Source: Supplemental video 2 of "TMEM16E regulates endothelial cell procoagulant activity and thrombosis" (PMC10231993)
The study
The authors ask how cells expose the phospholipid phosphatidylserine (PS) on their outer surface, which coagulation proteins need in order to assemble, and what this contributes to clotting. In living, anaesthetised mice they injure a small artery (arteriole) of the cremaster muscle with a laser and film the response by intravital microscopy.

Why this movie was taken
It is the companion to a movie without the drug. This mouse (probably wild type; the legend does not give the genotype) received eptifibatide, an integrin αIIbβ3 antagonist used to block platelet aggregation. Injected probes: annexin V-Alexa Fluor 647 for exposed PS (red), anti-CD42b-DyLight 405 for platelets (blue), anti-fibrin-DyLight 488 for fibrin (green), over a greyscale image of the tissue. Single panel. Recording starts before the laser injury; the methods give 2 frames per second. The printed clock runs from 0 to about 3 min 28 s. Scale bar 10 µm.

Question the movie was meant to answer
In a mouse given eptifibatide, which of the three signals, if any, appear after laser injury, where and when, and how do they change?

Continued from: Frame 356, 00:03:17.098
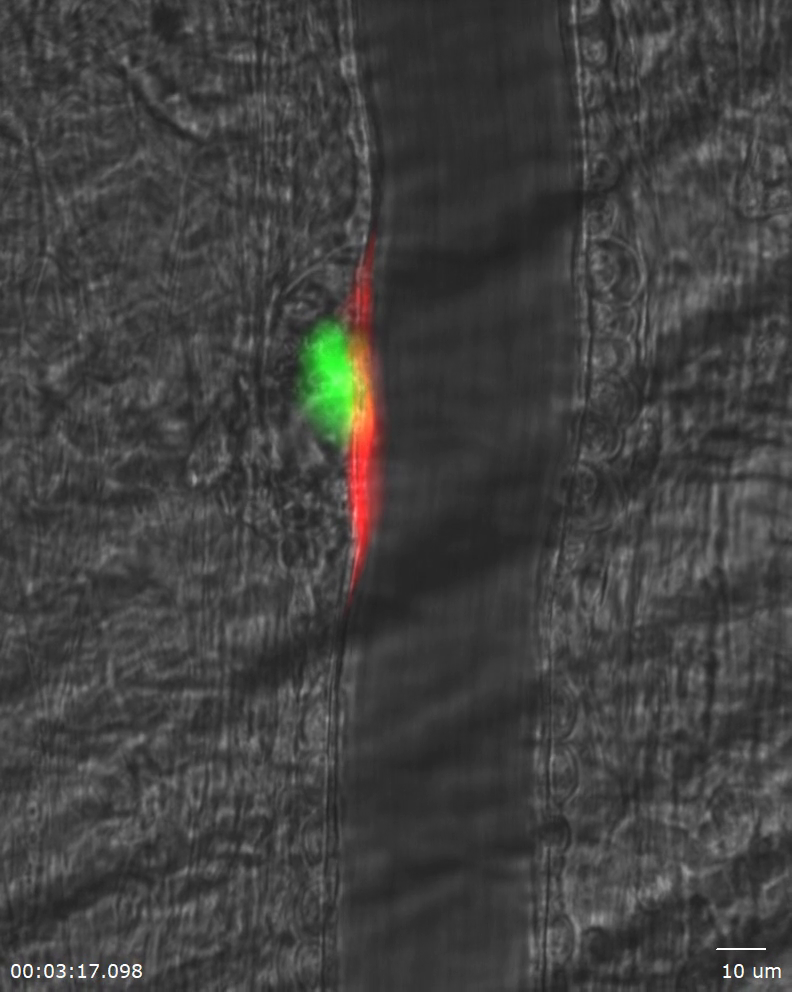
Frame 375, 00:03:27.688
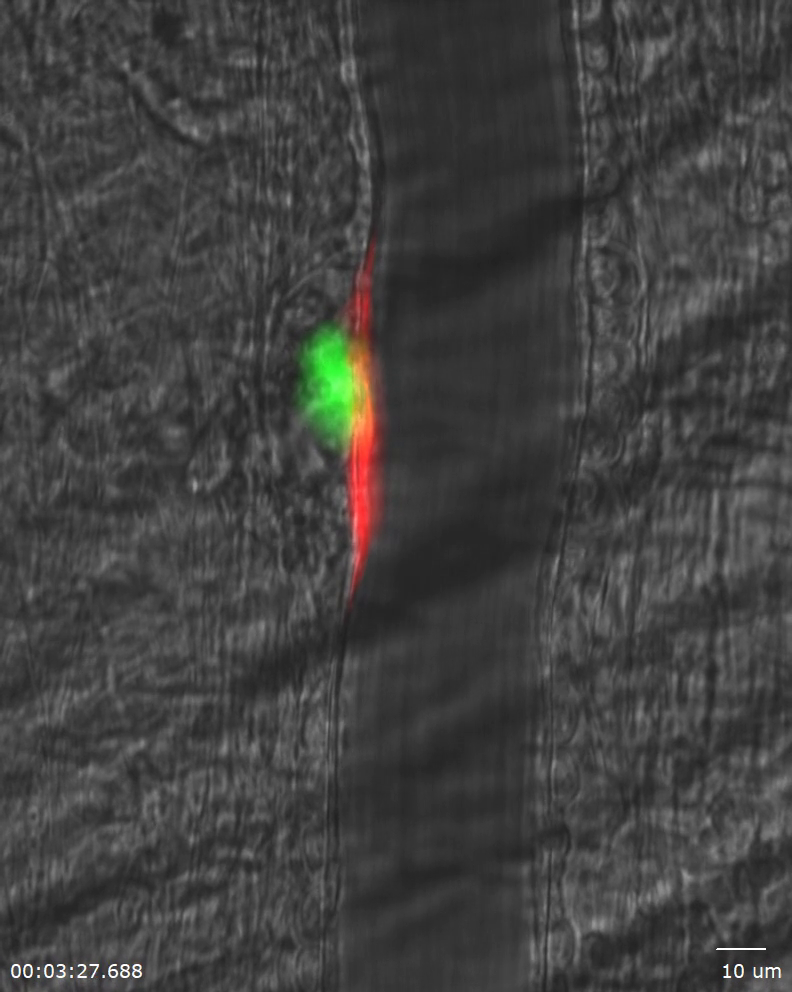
The wound ends the recording with PS still exposed on its lining and fibrin still in its damaged wall, about 3 min 20 s after injury, but both have stopped rising. Over these ten seconds annexin V changes by only about 1% overall, the strip stays about 75 µm long, and its tip does not advance, so the slow lengthening has at least paused. Fibrin keeps its outline and its overlap with the middle of the strip while its signal drops about another 2%. Its mottled interior is better explained by a small focus shift than by visible lysis, but the falling total leaves slow lysis, loss or bleaching open.

No CD42b-labelled platelets appear, and blood still fills an open lumen of unchanged width. In this eptifibatide-treated vessel, lasting PS exposure and fibrin thus outlived brief, sparse platelet binding, so neither needed a sustained platelet mass. Other laser-injury work likewise describes fibrin forming without appreciable platelet accumulation (PMC6899896). The strip's shape and place point to injured endothelium as the main PS source, but the movie cannot prove that this PS drove the fibrin or exclude help from the early platelets.

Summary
The resting arteriole carried fast blood with no clear deposits. The laser broke one wall between 6.1 and 7.1 s. A fibrin-channel flash there was gone by 8.2 s; the drug-free companion movie shows the same two-frame flash, so it was probably leaked label or laser-induced fluorescence, not fibrin. Beyond the wound the lumen narrowed to about 29 µm by 11-12 s, then partly relaxed; upstream it was narrowest near 27-30 s.

Platelets were visible from 9.9 s, although detection was probably interrupted just before. The larger deposits facing the stream slipped away by about 12 s, consistent with attachment without αIIbβ3 bridging. A sheltered few dwindled to nothing by about 2:35-2:40, and single platelets slid along the wall beyond the wound around 1:25-1:33. From 17-18 s the wounded lining exposed PS as a long strip, probably damaged endothelium, which brightened until about 3:15. Fibrin appeared faintly near 36 s, formed a mesh by 49 s, brightened until about 2:35, levelled off and then lost about 11% by the end. It stayed mostly inside the wall, probably because tissue factor is there and flow dilutes thrombin. PS and fibrin lasted to 3:28 with the lumen open.

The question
All three signals appear after injury. CD42b comes first as sparse, transient spots (10.98 s), mostly lost by 1:24 and absent at the end. Annexin V follows from 17-18 s along the wounded wall's luminal edge, roughly triples between 1:06 and 3:15 while lengthening, and persists. Fibrin follows from about 36 s on the outer side of that strip, overlaps its middle, peaks near 2:35-2:50 and persists (1:24, 2:21, 3:28).

The movie answers this clearly for the later time course, but only partly for the first seconds, because of the flash and possible detection gap. It shows no sustained platelet mass, whereas the companion vessel builds a large one that peaks near 2 min. Both vessels develop PS and fibrin. With one vessel each, differences in timing or amount cannot be credited to eptifibatide, but fibrin without appreciable platelet accumulation is described in other laser-injury work (PMC6899896). The movie does not prove that the PS is endothelial or that it drives fibrin.

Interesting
1. PS and fibrin come apart. Annexin V keeps rising for 40 s or more after fibrin levels off, most of all in the half of the strip that never gains fibrin. The strip grows from about 63 µm (1:24) to 74 µm (3:15), almost entirely at its downstream tip; allowing for brightening, about 5 µm of this remains. Flow-carried mediators or delayed scrambling could explain it; so could slow annexin V binding. Moderately sure. Test: a second PS probe, endothelial labelling and calcium imaging.

2. Fibrin becomes concentrated toward the lining. The outer patch where it first appeared fades between 1:24 and 2:00 while the side against the PS strip brightens, and later the whole signal declines. The companion's fibrin also declines late, so platelet-driven retraction is not needed; lysis, compaction, bleaching or focus remain possible. Test: z-stacks with labelled fibrinogen and a fibrinolysis inhibitor.

3. The arteriole narrows within seconds, beyond the wound first, and has not regained its starting width by the end, suggesting lasting smooth muscle tone without a platelet mass. The narrowing is certain, its cause is not. Test: vasodilators, smooth muscle calcium imaging and platelet depletion.

